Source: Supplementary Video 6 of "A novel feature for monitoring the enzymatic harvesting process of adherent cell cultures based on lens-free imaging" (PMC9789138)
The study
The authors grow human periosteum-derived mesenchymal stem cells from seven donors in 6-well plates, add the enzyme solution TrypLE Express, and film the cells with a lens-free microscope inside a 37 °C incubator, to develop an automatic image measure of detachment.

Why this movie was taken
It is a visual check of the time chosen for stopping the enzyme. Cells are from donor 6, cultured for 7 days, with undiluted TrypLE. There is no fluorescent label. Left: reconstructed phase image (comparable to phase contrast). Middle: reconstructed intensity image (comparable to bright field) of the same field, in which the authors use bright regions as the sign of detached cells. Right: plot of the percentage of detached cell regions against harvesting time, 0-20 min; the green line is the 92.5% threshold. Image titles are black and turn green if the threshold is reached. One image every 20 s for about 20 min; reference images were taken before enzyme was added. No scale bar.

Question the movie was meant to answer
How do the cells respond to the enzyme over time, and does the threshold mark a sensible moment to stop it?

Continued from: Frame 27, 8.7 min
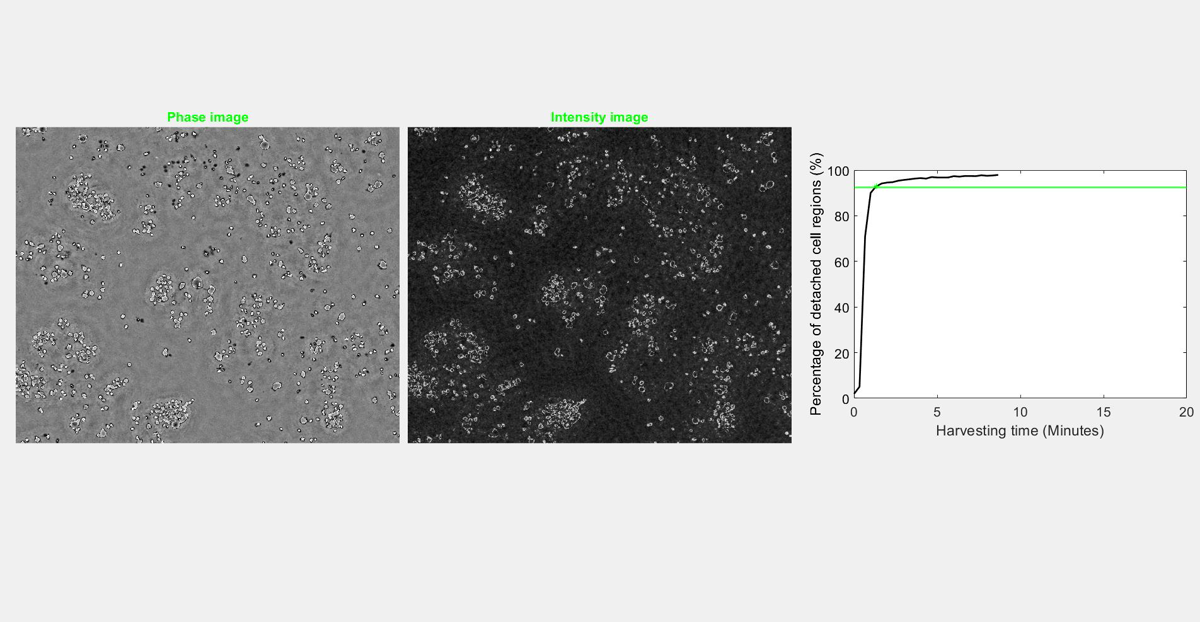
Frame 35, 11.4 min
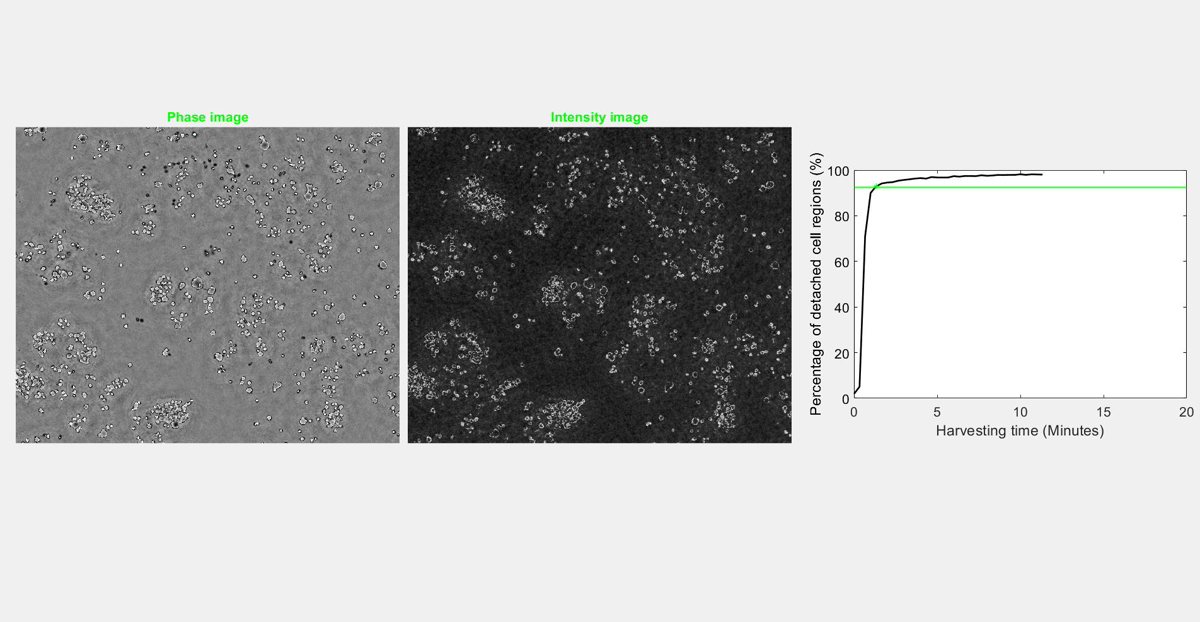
The culture is almost unchanged: the cells stay round and in place, the clusters keep their shapes, and the detached fraction stays flat at about 98%. None re-spreads, as expected while protease is present and calcium is probably still low. Beneath this flat curve the slow loss of dark-in-phase cells goes on; they are now little more than half as many as at 3.7 min, so some cells are probably still finishing their rounding or lifting slightly.

This stillness does not show that the cells remain tethered. A rounded mammalian cell is denser than the fluid and large enough that thermal motion should carry it less than one cell diameter in under three minutes, so a fully released cell could rest on the plastic just as quietly as one held by a few remaining adhesions or membrane strands. The measure therefore reports rounding more directly than physical release; tapping or gentle flow would tell these states apart.

Ten minutes past threshold, the enzyme has gained only about five percentage points, most of them early. That supports stopping near the threshold, although cell yield and viability are not measured here.

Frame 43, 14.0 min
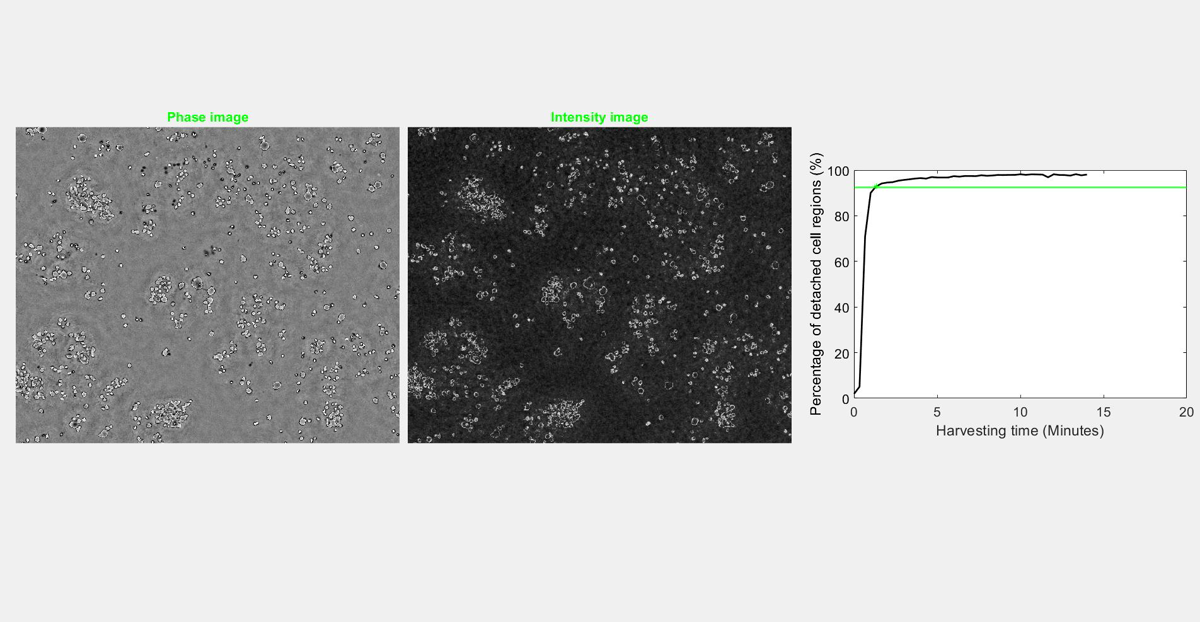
The culture remains on its plateau, with rounded cells and clusters holding their places and the detached fraction near 98%. The plot dips by about one percentage point just before 12 min and recovers at once. No matching flattening is visible, and re-spreading would need new integrin adhesions and actin-driven protrusion, normally over many minutes and with calcium and intact surface proteins. The phase image also has slightly stronger contrast at that one time point only. The dip is therefore probably measurement noise.

Most cells still refract strongly and keep distinct outlines, and still fewer of them are dark in phase than at 11.4 min. A cell that lost membrane integrity would leak protein and usually lose contrast, so widespread lysis is unlikely even after more than twelve minutes past threshold. Subtler harm, including loss of surface receptors or early death signalling, could still go unseen, so stable contrast does not show that this extra exposure is harmless.

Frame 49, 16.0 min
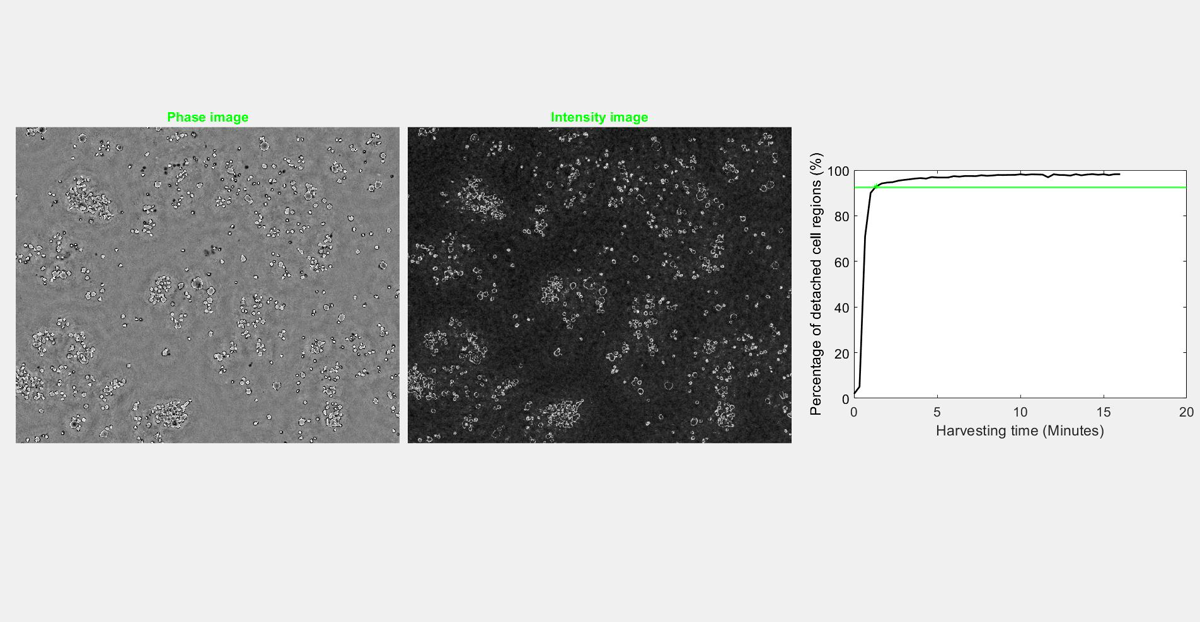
The culture is still on its plateau: over these two minutes the cells stay round, the surviving clusters keep their outlines, and the detached fraction remains near 98%. The earlier brief dip has not returned, which supports reading it as measurement noise rather than a start of re-spreading.

The missing 2% need not be a resistant population of anchored cells. I see no clear spindle-shaped cells left, and many rounded cells show up in the intensity image as a bright rim around a darker center, so the measure may simply saturate just below 100%. A few weakly spread cells could still go unnoticed at this resolution.

The central island's core and the compact upper-left and bottom clusters have now outlasted more than fourteen minutes beyond threshold. More time in still fluid therefore seems unlikely to separate them, whether residual matrix binds their cells or they merely rest in contact.

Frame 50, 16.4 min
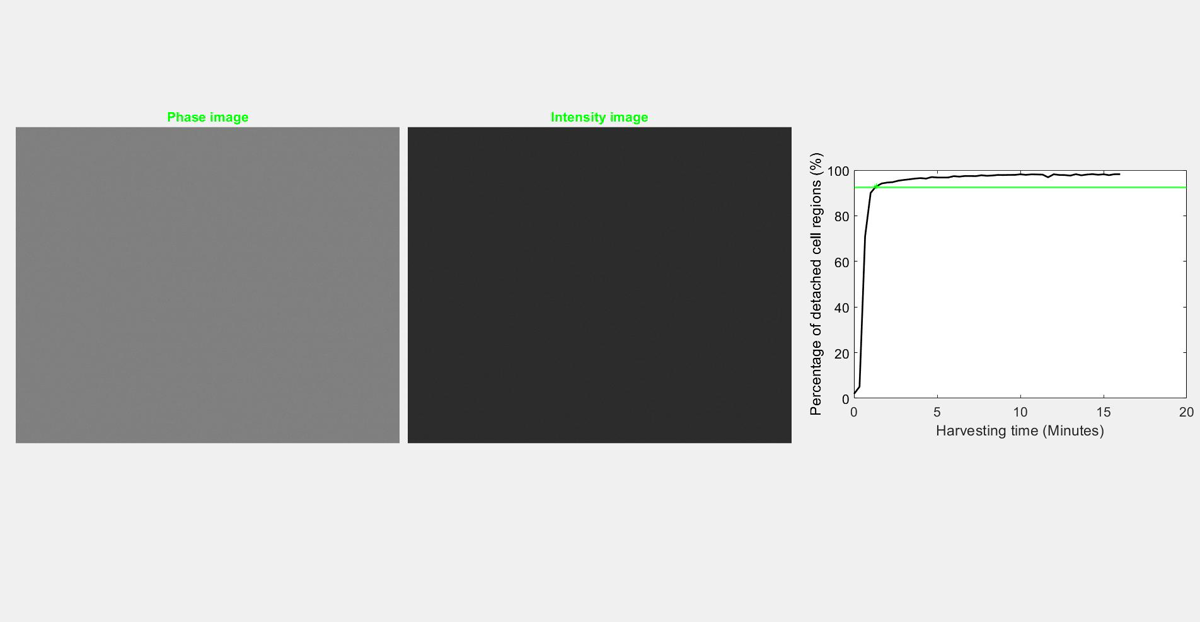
This frame gives no evidence about the cells. Every rounded cell and cluster is absent from both reconstructions at once, the fine background texture is gone too, and the detached-fraction curve gains no new point after 16.0 min. This is most likely a failed or unlit exposure, or an interruption of the recording, rather than a cellular event.

Biology could hardly erase the field within about 20 s. Lysing cells would leave ghosts, nuclei and debris, and should fail at different moments after so long a stable plateau. Flow could carry off rounded cells, but would probably leave some stragglers, and bare plastic earlier still showed background texture. Re-spreading cells would flatten over many minutes and remain visible in phase.

The last reliable state is therefore that at 16.0 min: rounded cells, persistent clusters and about 98% detached. The titles' threshold signal cannot confirm that this still holds. Whether the cells stayed in place needs a later readable image.

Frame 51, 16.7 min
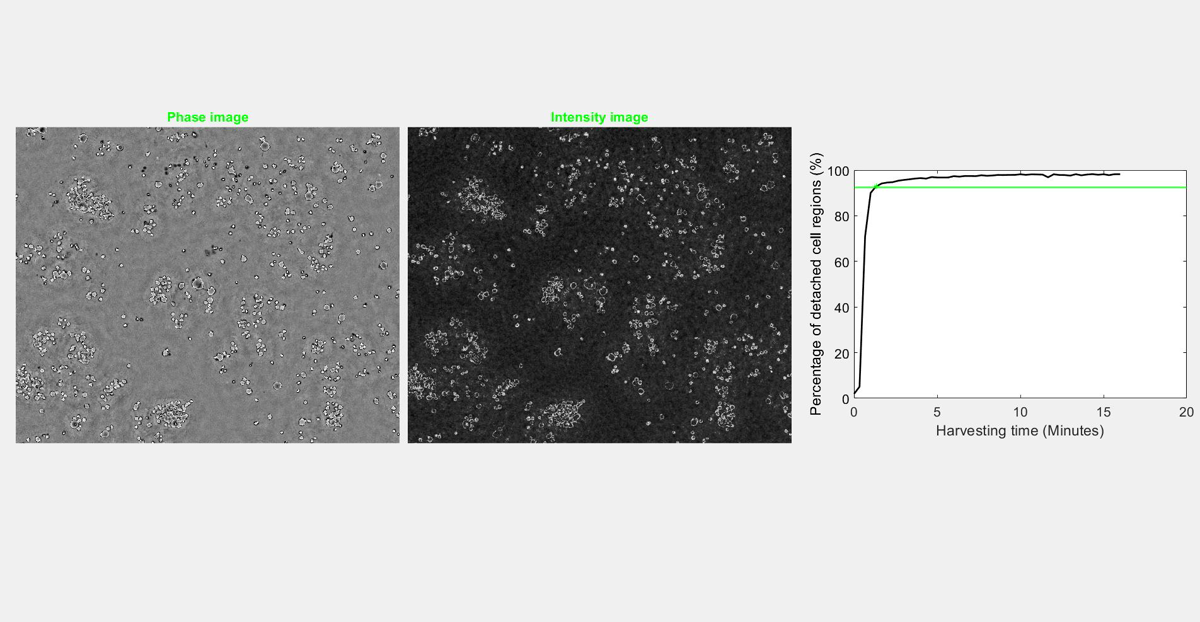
The cells came through the blank moment unchanged: they are still round, and the upper-left cluster, the central island's tight core with looser cells beside it, and the bottom cluster are all back in their familiar places. This confirms that the 16.4 min frame was an imaging failure. Lysed or washed-away cells could not rebuild the same arrangement in 20 s, and a strong current or jolt would probably have scattered cells that hold on weakly, if at all.

The detached-fraction curve still ends at about 98% at 16.0 min, perhaps because the missing measurement breaks the line, so the plateau now rests on cell shape alone. I see no spreading cells.

Many cells show as bright rims around darker centers, and some rings are clearly larger than others. Mesenchymal cultures often mix small and large cells, but swelling, touching cells or differences in height could also contribute. Most outlines remain distinct, which again argues against widespread lysis.

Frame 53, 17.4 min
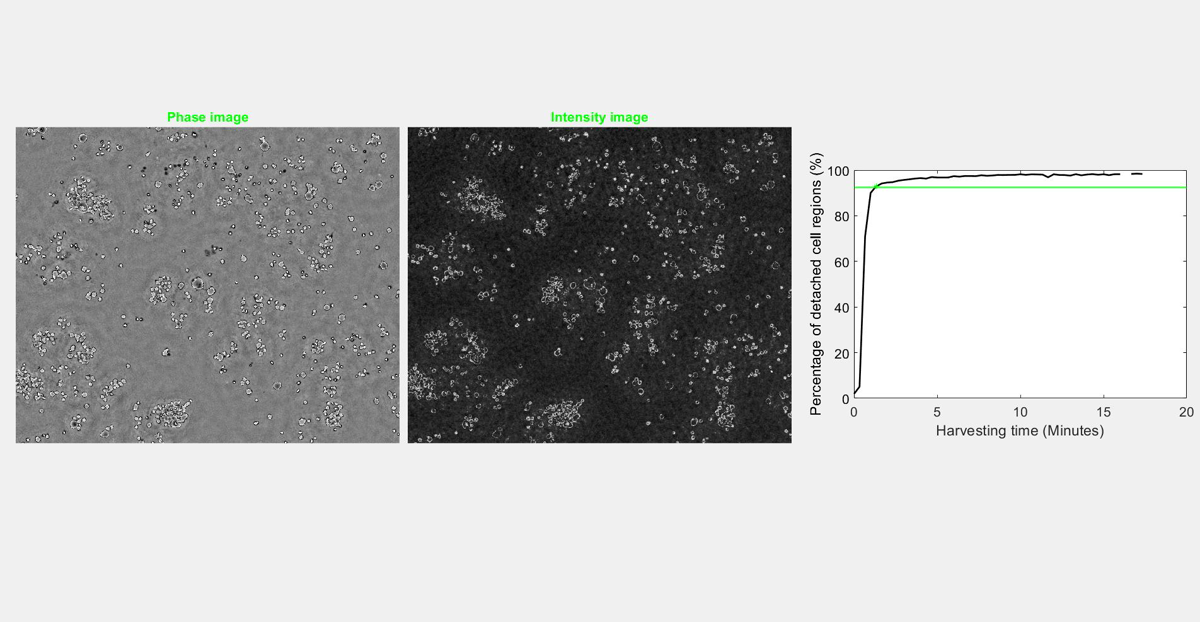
The cells are still at rest in their rounded, detached state: single cells and clusters keep their places and shapes, with no sign of spreading, dispersal or lysis. The detached-fraction curve has resumed at about 98%, level with its value before the blank moment and separated from it only by a short break. This confirms my guess that the failed image merely interrupted the line, so the plateau again rests on the measurement as well as on cell shape.

The conspicuously large round body beside the central island's core keeps its size and sharp rim. Rapid swelling is therefore not under way there, although 40 s is too short to exclude a slow change; an unusually large cell or a tight ball of several cells remains more likely. About sixteen minutes past the threshold, further enzyme exposure still yields no visible gain in rounding or in separation of the clumps.

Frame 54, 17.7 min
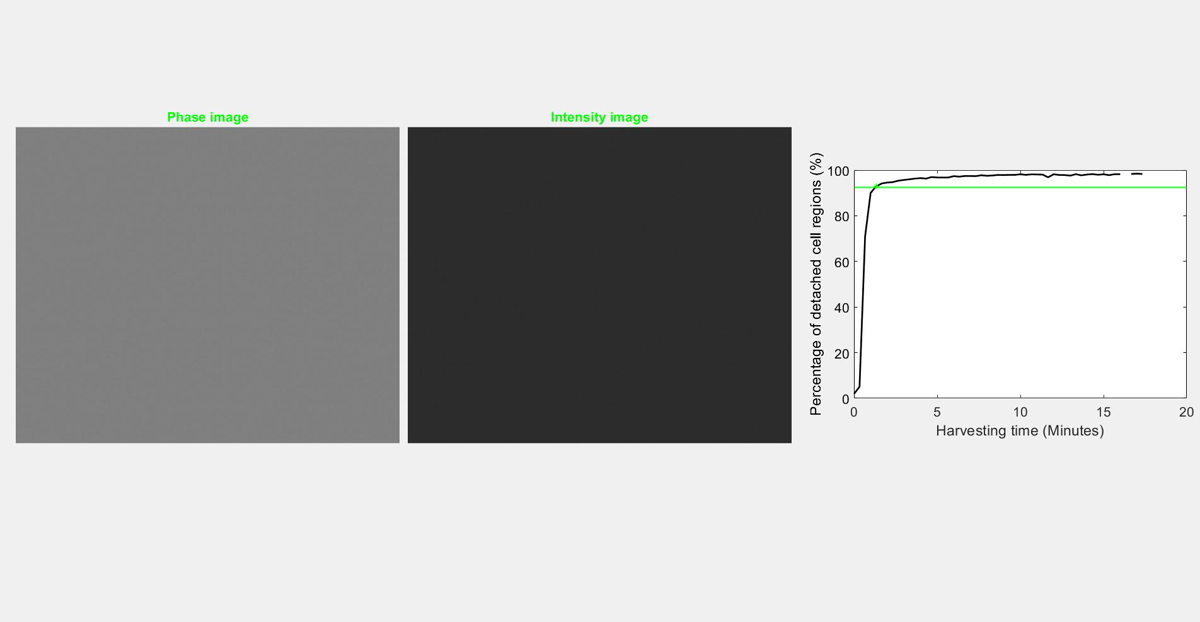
The cells cannot be read in this frame: every rounded cell, cluster and trace of background texture is missing from both reconstructions, and the detached-fraction curve gains no point beyond about 98% at 17.4 min. This repeats the blank at 16.4 min, after which the same cells and clusters reappeared in place, so a second imaging failure is much the likeliest reading. Cells that were round, sharply outlined and still 20 s earlier gave no warning of lysis or release, and neither process should also erase the background.

The cells are probably still resting on the plastic as rounded singles and clumps, but that is inferred from 17.4 min, not seen here. The recurrence points to an intermittent recording fault. Unlike after the first blank, persistence of the arrangement is not yet confirmed: if the plate were being handled or the cells collected now, this frame could not show it.

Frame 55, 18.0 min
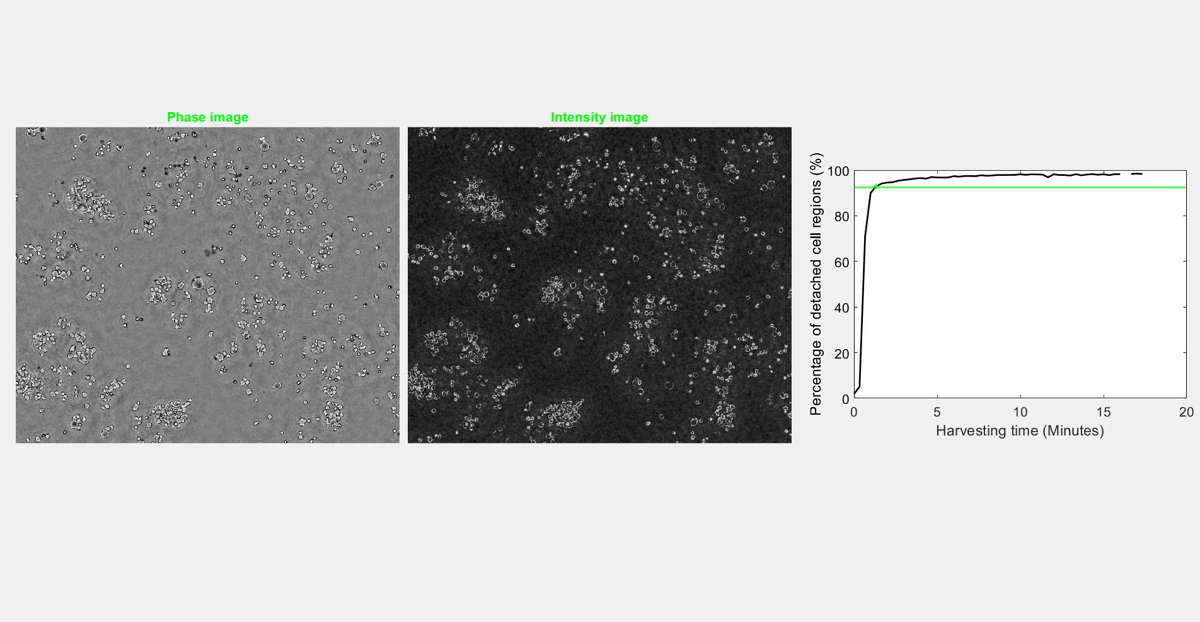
The cells are still rounded and resting where they were, so the second blank was also an imaging failure and the cells were not collected during it. The upper-left cluster, the central island's tight core with looser cells beside it, and the bottom cluster have all returned in the arrangement last seen at 17.4 min. Loosely resting cells would probably have been rearranged by pipetting or a strong jolt.

The detached-fraction curve gains no new point beyond about 98%, as happened just after the first blank, so the plateau again rests on cell shape for now. No cell shows the flattened, elongated outline that re-spreading would bring. The large round bodies beside the central core keep distinct rims, giving no sign of bursting or rapid swelling. More than sixteen minutes past threshold, the clumps remain undispersed; whether the extra digestion has cost viability or surface proteins is still not visible here.

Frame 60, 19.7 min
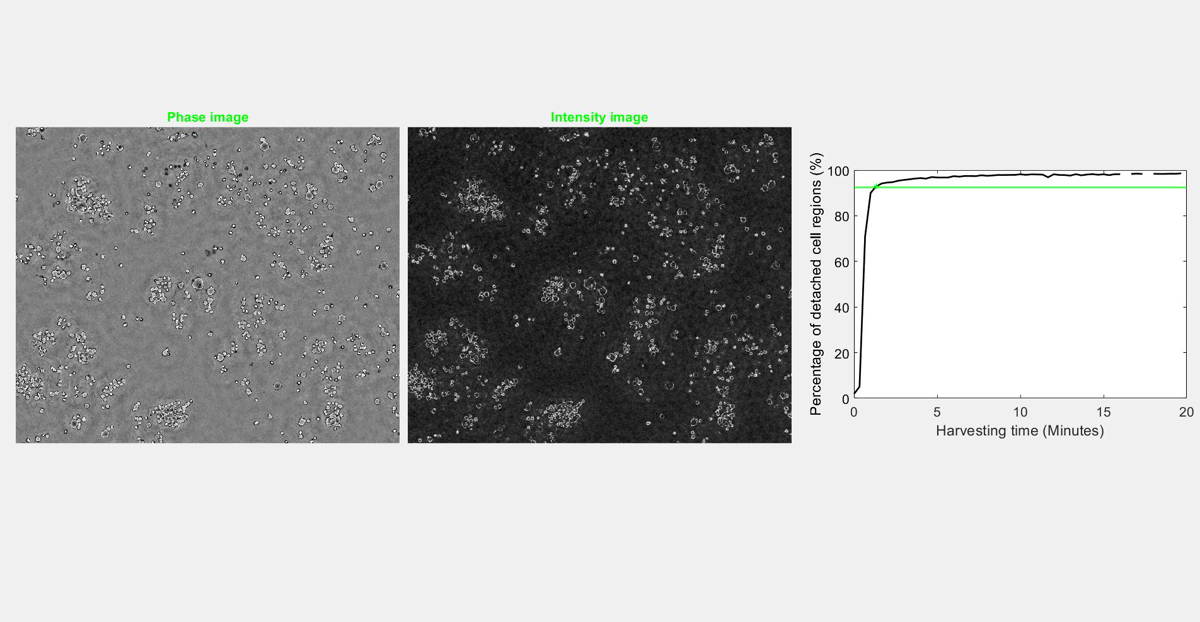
The cells end the recording as they have been for more than ten minutes: round, quiet and in place. The upper-left cluster, the central island's core with looser cells beside it, and the bottom cluster keep their arrangement, and the resumed curve stays flat near 98%, confirming the plateau after the second blank. The slow loss of dark-in-phase cells has continued, to about a third of the number at 3.7 min, so cell shape or height was still changing after the measure had levelled off.

Across the whole movie, most of the shape change was over in little more than a minute. This fits adhesions failing together once enough were cut or starved of calcium, letting actomyosin tension round the cells. More than eighteen minutes beyond threshold added only five or six percentage points, mostly early, so the threshold marks a sensible point to stop for rounding.

It does not mark a single-cell suspension, nor does the stillness of the clumps show that something binds them, since released cells may simply rest in contact. Recovery after pipetting, viability and surface-protein assays would be needed to judge harvest quality.

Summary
Periosteum-derived mesenchymal cells stay flat because integrin adhesions resist actomyosin tension, while cadherins and cell-made matrix link neighbours. TrypLE cuts exposed adhesion proteins, and its usual chelator removes calcium, so tension should round the cells. At 0.0 min the cells formed an aligned, nearly confluent sheet. At 0.3 min two patches opened, with rounding cells along their rims. By 0.7 min the sheet had torn into bands and islands, and the detached fraction had jumped from about 5% to 70%. It reached about 90% at 1.0 min and crossed the threshold near 1.3 min as most remaining spindle cells rounded. Some clusters moved bodily: the bottom one was drawn toward the lower-left patch and then moved back (0.7–1.3 min), and the upper-left one was drawn along a stretched cell (1.3–2.3 min), then jumped back after 3.0 min. Other clusters split or loosened. From about 6 min rounded cells and clumps stayed in place, with the fraction near 98%, while cells that looked dark in phase slowly became fewer. Two blank frames (16.4 and 17.7 min) were imaging failures, since the same arrangement returned each time. No cell visibly re-spread.

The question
The movie answers this partly. The cells' response is clear: collective retraction and rounding within little more than a minute (0.3–1.3 min), slower loosening of clusters (1.3–3.7 min), then a plateau (6.0–19.7 min). The threshold is a sensible stop for rounding, because more than eighteen further minutes added only five or six percentage points. It does not mark complete dissociation: clumps present at 1.7 min persist at 19.7 min. Nor does rounding prove release, since still cells may be tethered or simply resting. The timing is not general: in the companion movies, donors 2 and 4 cross the threshold only at about 9–10 min, and donor 5 in diluted enzyme never does within 20 min. With one field from this donor, and no recovery, viability or surface-protein data, the movie cannot show that this is the best stopping time.

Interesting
First, the sheet retracted into bands and islands (0.7–1.0 min), suggesting that anchors to plastic failed before links between cells. Donor 1, also seven days old in undiluted enzyme, instead rounded evenly in place, so this sheet was probably bound together more strongly or tensed more. I am moderately confident, because fluid shear could contribute. Faster imaging with labelled cadherin and fibronectin, with or without a myosin inhibitor and under controlled flow, would test this.

Second, the upper-left cluster advanced several cell widths toward the fixed outer end of a shortening, stretched cell, and later jumped back by about two. The movement is clear and its neighbours stayed still; a tether that pulled and then failed is the likeliest cause, but a local current is possible. Labelled actin and tracer beads in the fluid would separate these.

Third, cells dark in phase fell to about a third of their 3.7 min number while the detached fraction hardly changed. The same happens in donor 4 but not in the diluted culture of donor 5, which favours a slow effect of the enzyme over a recording artefact, though donors differ and focus could contribute. Focal stacks and a gentle-flow release test would show whether these cells were finishing rounding or lifting off.

